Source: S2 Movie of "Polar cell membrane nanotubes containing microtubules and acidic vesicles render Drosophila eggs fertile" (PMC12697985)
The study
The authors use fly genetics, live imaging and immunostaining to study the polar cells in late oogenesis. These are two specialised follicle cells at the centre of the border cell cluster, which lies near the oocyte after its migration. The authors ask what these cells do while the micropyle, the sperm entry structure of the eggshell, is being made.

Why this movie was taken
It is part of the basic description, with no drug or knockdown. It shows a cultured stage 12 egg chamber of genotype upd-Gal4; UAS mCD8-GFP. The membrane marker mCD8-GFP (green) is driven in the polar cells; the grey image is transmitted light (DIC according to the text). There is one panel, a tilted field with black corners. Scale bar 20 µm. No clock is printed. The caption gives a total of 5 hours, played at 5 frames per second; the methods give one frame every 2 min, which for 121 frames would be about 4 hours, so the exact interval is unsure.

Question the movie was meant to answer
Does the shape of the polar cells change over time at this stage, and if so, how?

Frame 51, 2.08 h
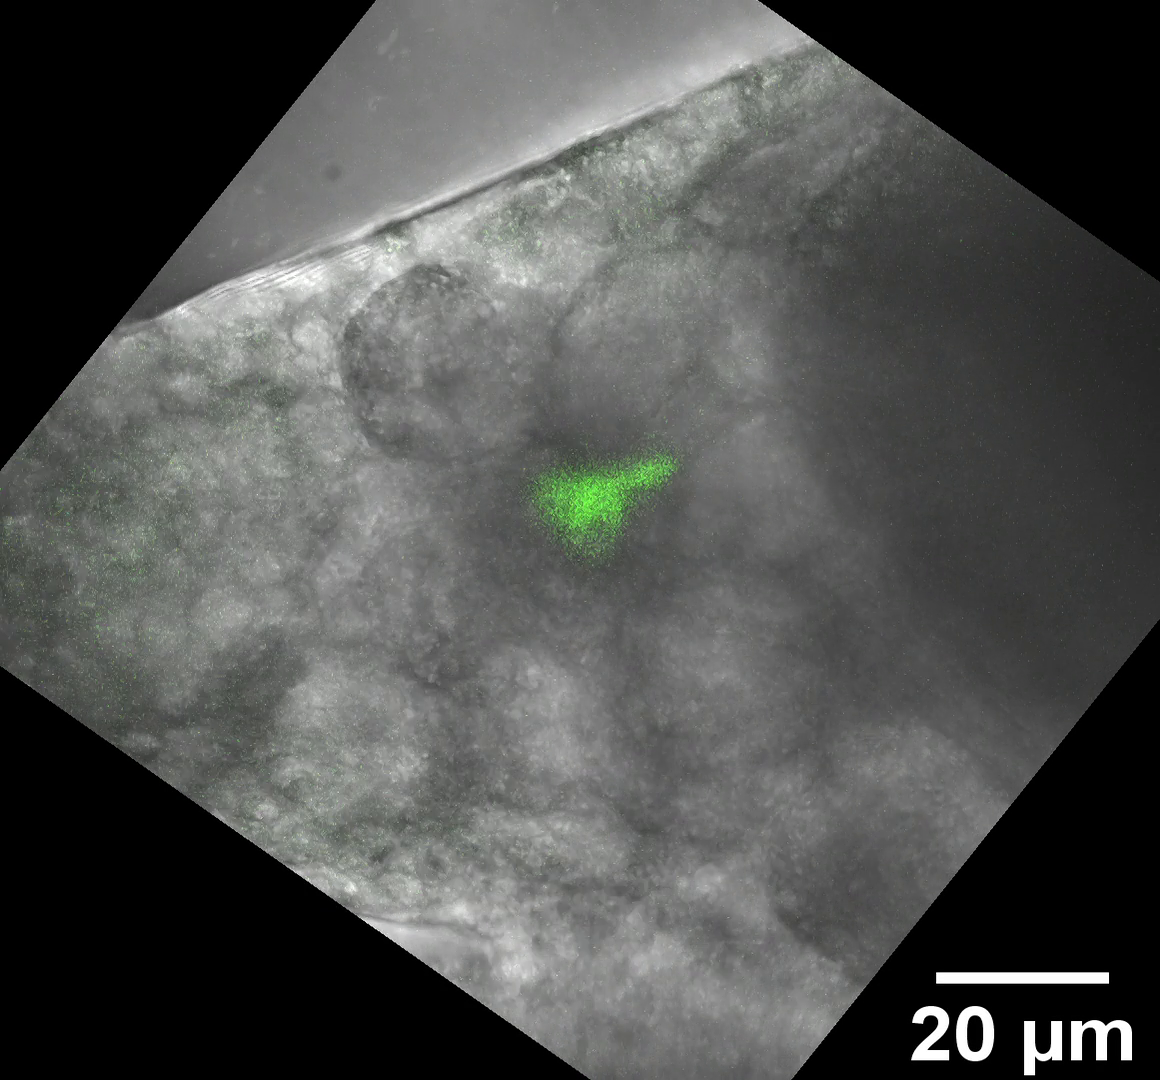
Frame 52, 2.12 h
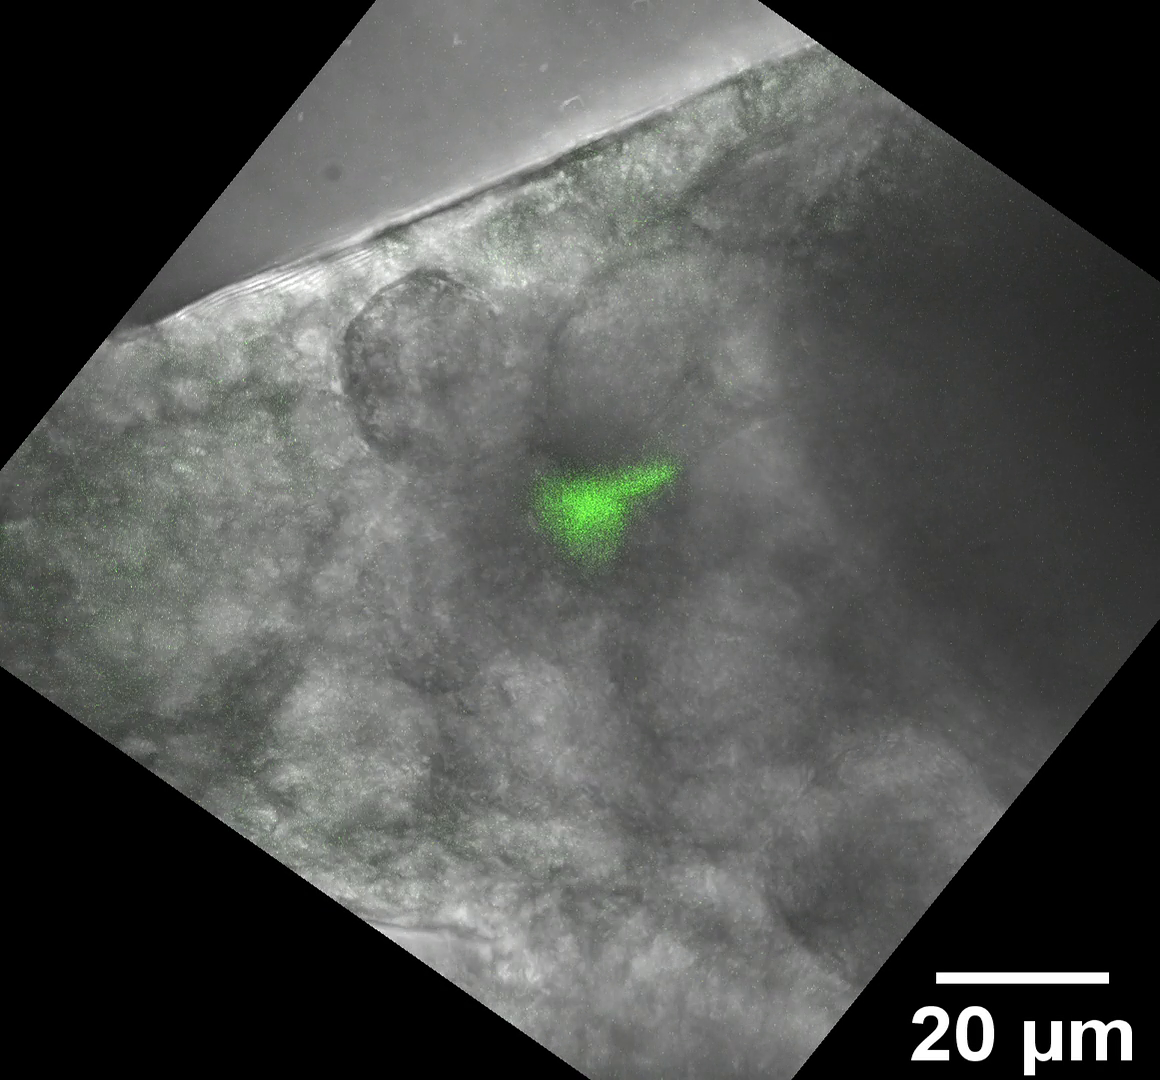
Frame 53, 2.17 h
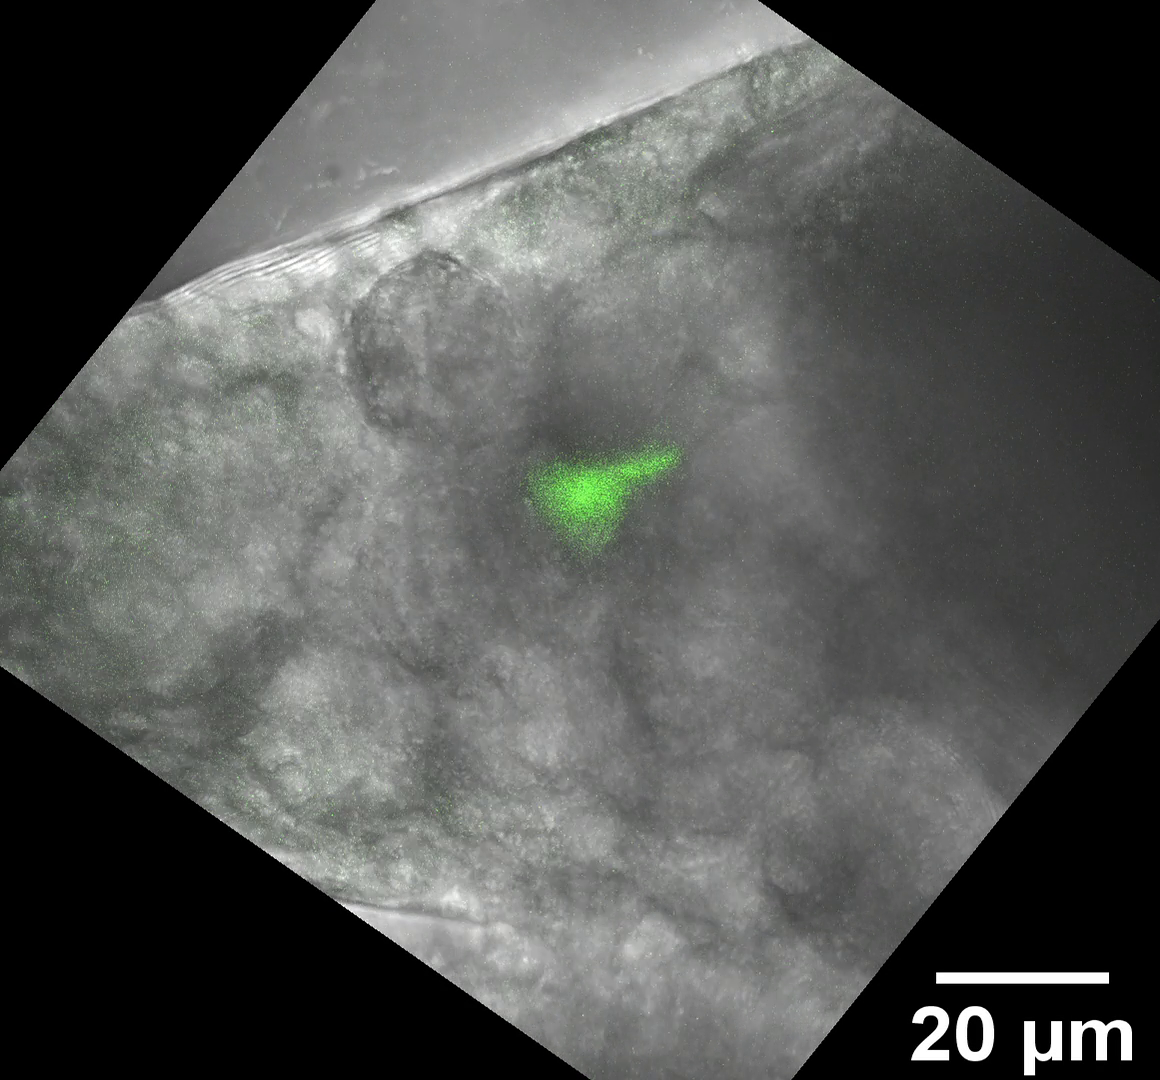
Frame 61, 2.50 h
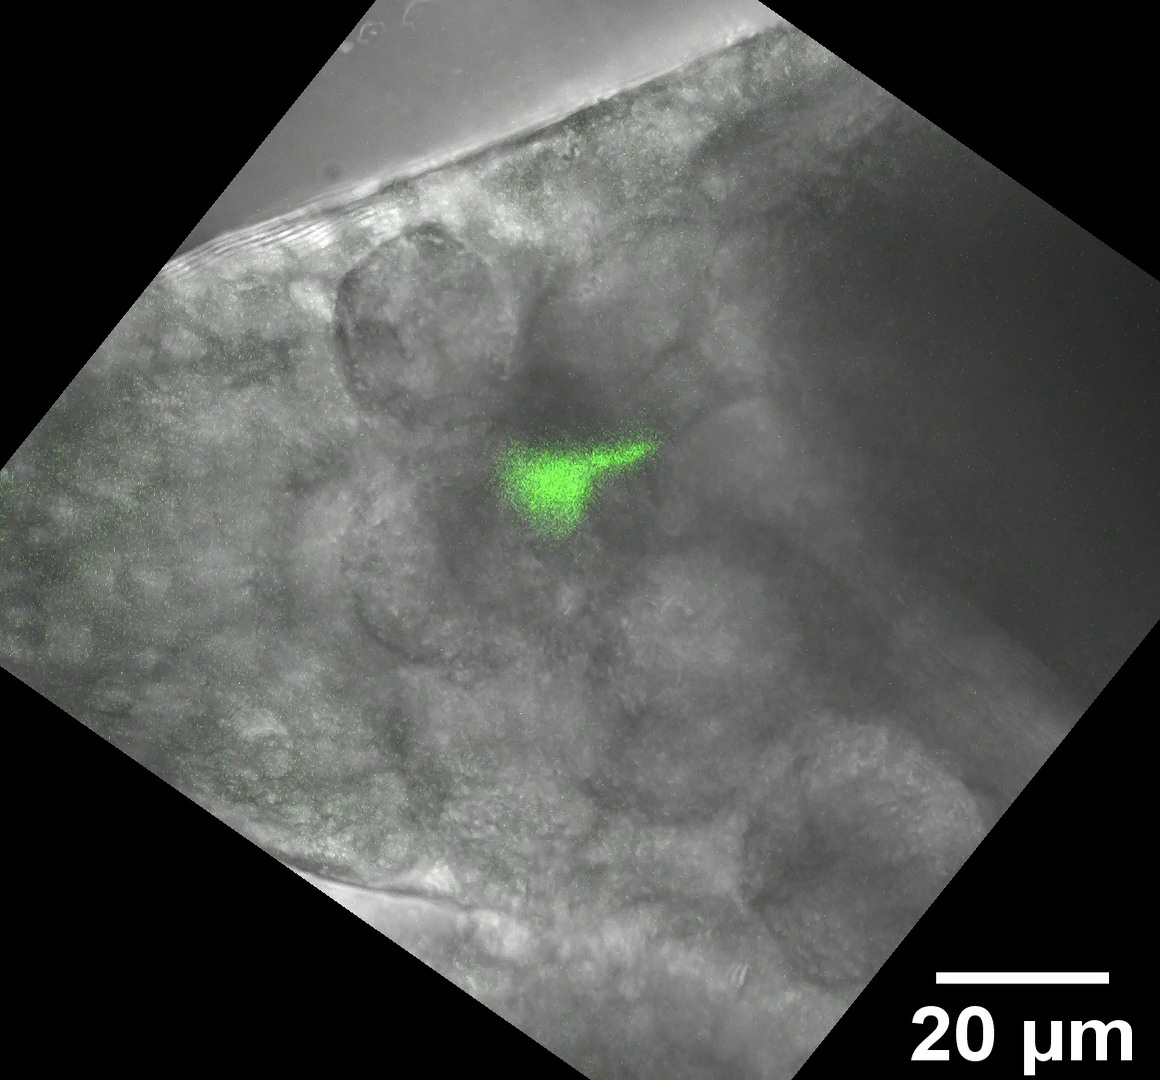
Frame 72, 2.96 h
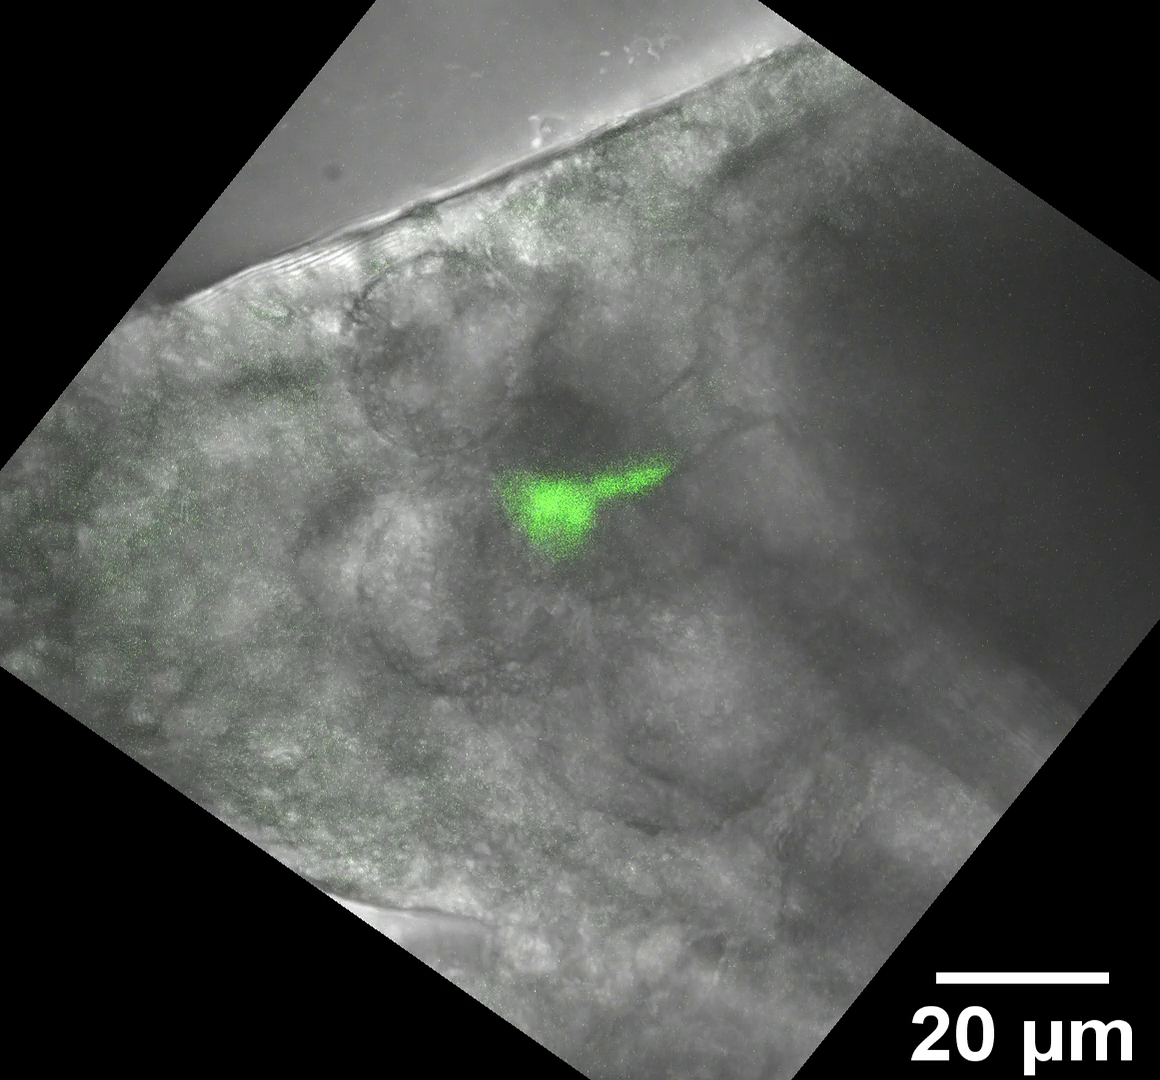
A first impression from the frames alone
The pair elongates because its body recedes from a finger tip that keeps its place. Seen: body plus finger grows from about 17 to 30 µm, while the tip shifts only about 1–2 µm relative to the junction between rounded profiles ahead of it. The rear moves away from the oocyte. Known: in the zebrafish olfactory placode, axons lengthen when cell bodies move away from anchored tips (PMC5561127). Inference: the micropyle template may be drawn out backward from a fixed end rather than grown forward into the oocyte, which would set the channel length by how far the body travels. The background asks only whether shape changes, so this mode is not explained by it. Limits: there appears to be one optical plane, the landmarks are unlabelled, and tilt of the pair into the plane could add apparent length.

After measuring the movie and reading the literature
One fly polar cell pair backs from tip
In one filmed egg chamber, the finger of the cell pair that helps make the sperm entry channel got longer mainly because the cell bodies backed away from the egg while the finger's tip stayed within about 1–2 µm of the same place in the tissue; a second chamber behaved similarly, but others did not show it.

The polar cells sit in front of the fly oocyte and send out a finger where the sperm channel will form. The first reader claimed that the finger lengthens because the bodies retreat from a stationary tip. Tests that would settle this in 3D (z-stacks, labelled membranes at the tip, bleach marks on the shaft) cannot be run here, and the repeat test is weak: 1 of 5 other movies agrees.

In the main movie the projected observation holds. In frames 51–121 the pair grows from 16.6 to 30.1 µm and the finger from about 6 to 15 µm. Against five tissue patches ahead of or beside the tip, the tip nets 0.6 µm forward, the finger base goes back 8.6 µm and the rear 12.8 µm. Twelve automatic patches agree. The tip is not perfectly still: it dips 1.3 µm back, then advances 1.9 µm. A bright bulb remains at the tip while the shaft behind it dims, consistent with drawing out, which is inference.

Two things limit this. About a third of the growth lies in the bodies, which come to lie in tandem, and rising body area suggests some rotation into the plane. Rotation alone would need about 56° of tilt, which is hard to reconcile with tip and body both bright at frame 51. In frames 1–51 the finger emerges with no gain in total length, so that phase is not body retreat as measured.

A faint filament reaches some 10 µm beyond the tip in frames 4–43. It may be a tether, or one of the early thin protrusions the authors mention; neither was tested.

Elsewhere, S10 agrees (tip -1.5, rear -7.2 µm). Against a generally fixed tip, in S4 and late S6 the pair does not lengthen and tip and body move together by 3–5 µm. S3 nominally shows forward growth, but its patches disagree. The nocodazole movie, which could have shown whether bodies retreat without a finger, could not be registered.

The paper measures length from the cell itself and describes extension toward the oocyte; I found no mention of retreat, though Fig 4, S3 Fig and S5 Fig were not opened. Backward lengthening from attached tips is known in zebrafish axons and worm dendrites. What is left as new is its measurement in this cell, in 2 of 6 chambers, one of them clear. I put the mode at about 70% for this chamber and 35% as the usual one. Anchor, force and any effect on channel length are untested.

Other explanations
1. Tilt of the pair into the image plane. For: body edges are blurred around frame 51; projected body area rises from 77 to 103 µm² and summed green from 538 to 816, so some rotation or refocus is likely. Against: a constant ~30 µm length seen as 16.6 µm needs a ~56° tilt and the rear ~25 µm deeper than the tip (arithmetic), yet tip and body are both bright at frame 51. As main cause about 18%; as partial contributor likely.
2. Rearrangement of the two bodies from overlapping to tandem. For: body length 10.3 to 14.3 µm, rear cell appears as a separate ring. Against as sole cause: the finger base itself recedes 8.6 µm. Partial contributor about 80%.
3. Forward outgrowth of the tip, the paper's wording. For: +1.9 µm advance after frame 65; S3 frames 10–26 nominally tip +5.3, rear +0.6 µm, though patches disagree (SD 5.4). Against: net +0.6 µm over frames 51–121. As main mode in this chamber about 8%; in other chambers open.
4. Body substance squeezed into the finger. For: frames 1–51, where total length is flat. Against in frames 51–121: centroid and rear also recede.
5. Threshold, bleaching or drift artefact. Against: thresholds 10–60 agree and mean green stays 72–77. About 3%.

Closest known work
Nearest opened: PMC5561127 (passages, zebrafish olfactory placode): axons lengthen as cell bodies move away from tips attached to the brain; same geometry, but neurons, with forces tested. PMC6400498 (passages, worm amphid): tips attached while bodies move away later; first carried forward by epidermis; neurons. PMC12697985 (source, opened): same finger, length only, described as extending toward the oocyte. Abstracts only: PMC3898071 (fly renal tubule tip anchors), PMC10112906 (centripetal migration), PMC6334976 (zebrafish micropylar cell). Left as new: a measured retreat of the polar cell body from a nearly fixed finger tip, in 1 chamber clearly and a second in agreement. Six searches found no report of it; older micropyle papers outside the open collection could not be searched.

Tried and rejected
Results against or not usable, all relative to tissue patches: S4 tip +3.9, rear +3.2 (SD 1.0, length 12.7 to 13.4 µm); S6 frames 84–112 tip -5.4, rear -4.9 (SD 1.2, 16.3 to 15.8 µm); both show a tip moving with its body. S3 tip +5.3, rear +0.6 (SD 5.4, 14.3 to 19.0 µm), nominal forward growth, not trusted; its late frames show a roughly constant tip-to-edge gap. S8 nocodazole tip +8.0, rear +3.9 (SD 4.5, 13.4 to 17.5 µm), not trusted. S6 frames 8–79 tip +0.95, rear -0.8 (one patch). Main frames 1–51 tip +4.1, rear +5.1 (SD 4.7). In S10 the gap from tip to the oocyte edge looks, by eye, slightly smaller at the end, which does not match its tip -1.5 µm. The 34 px finger cut locked to the tip bulb and was dropped. A check returned nothing and was redone.

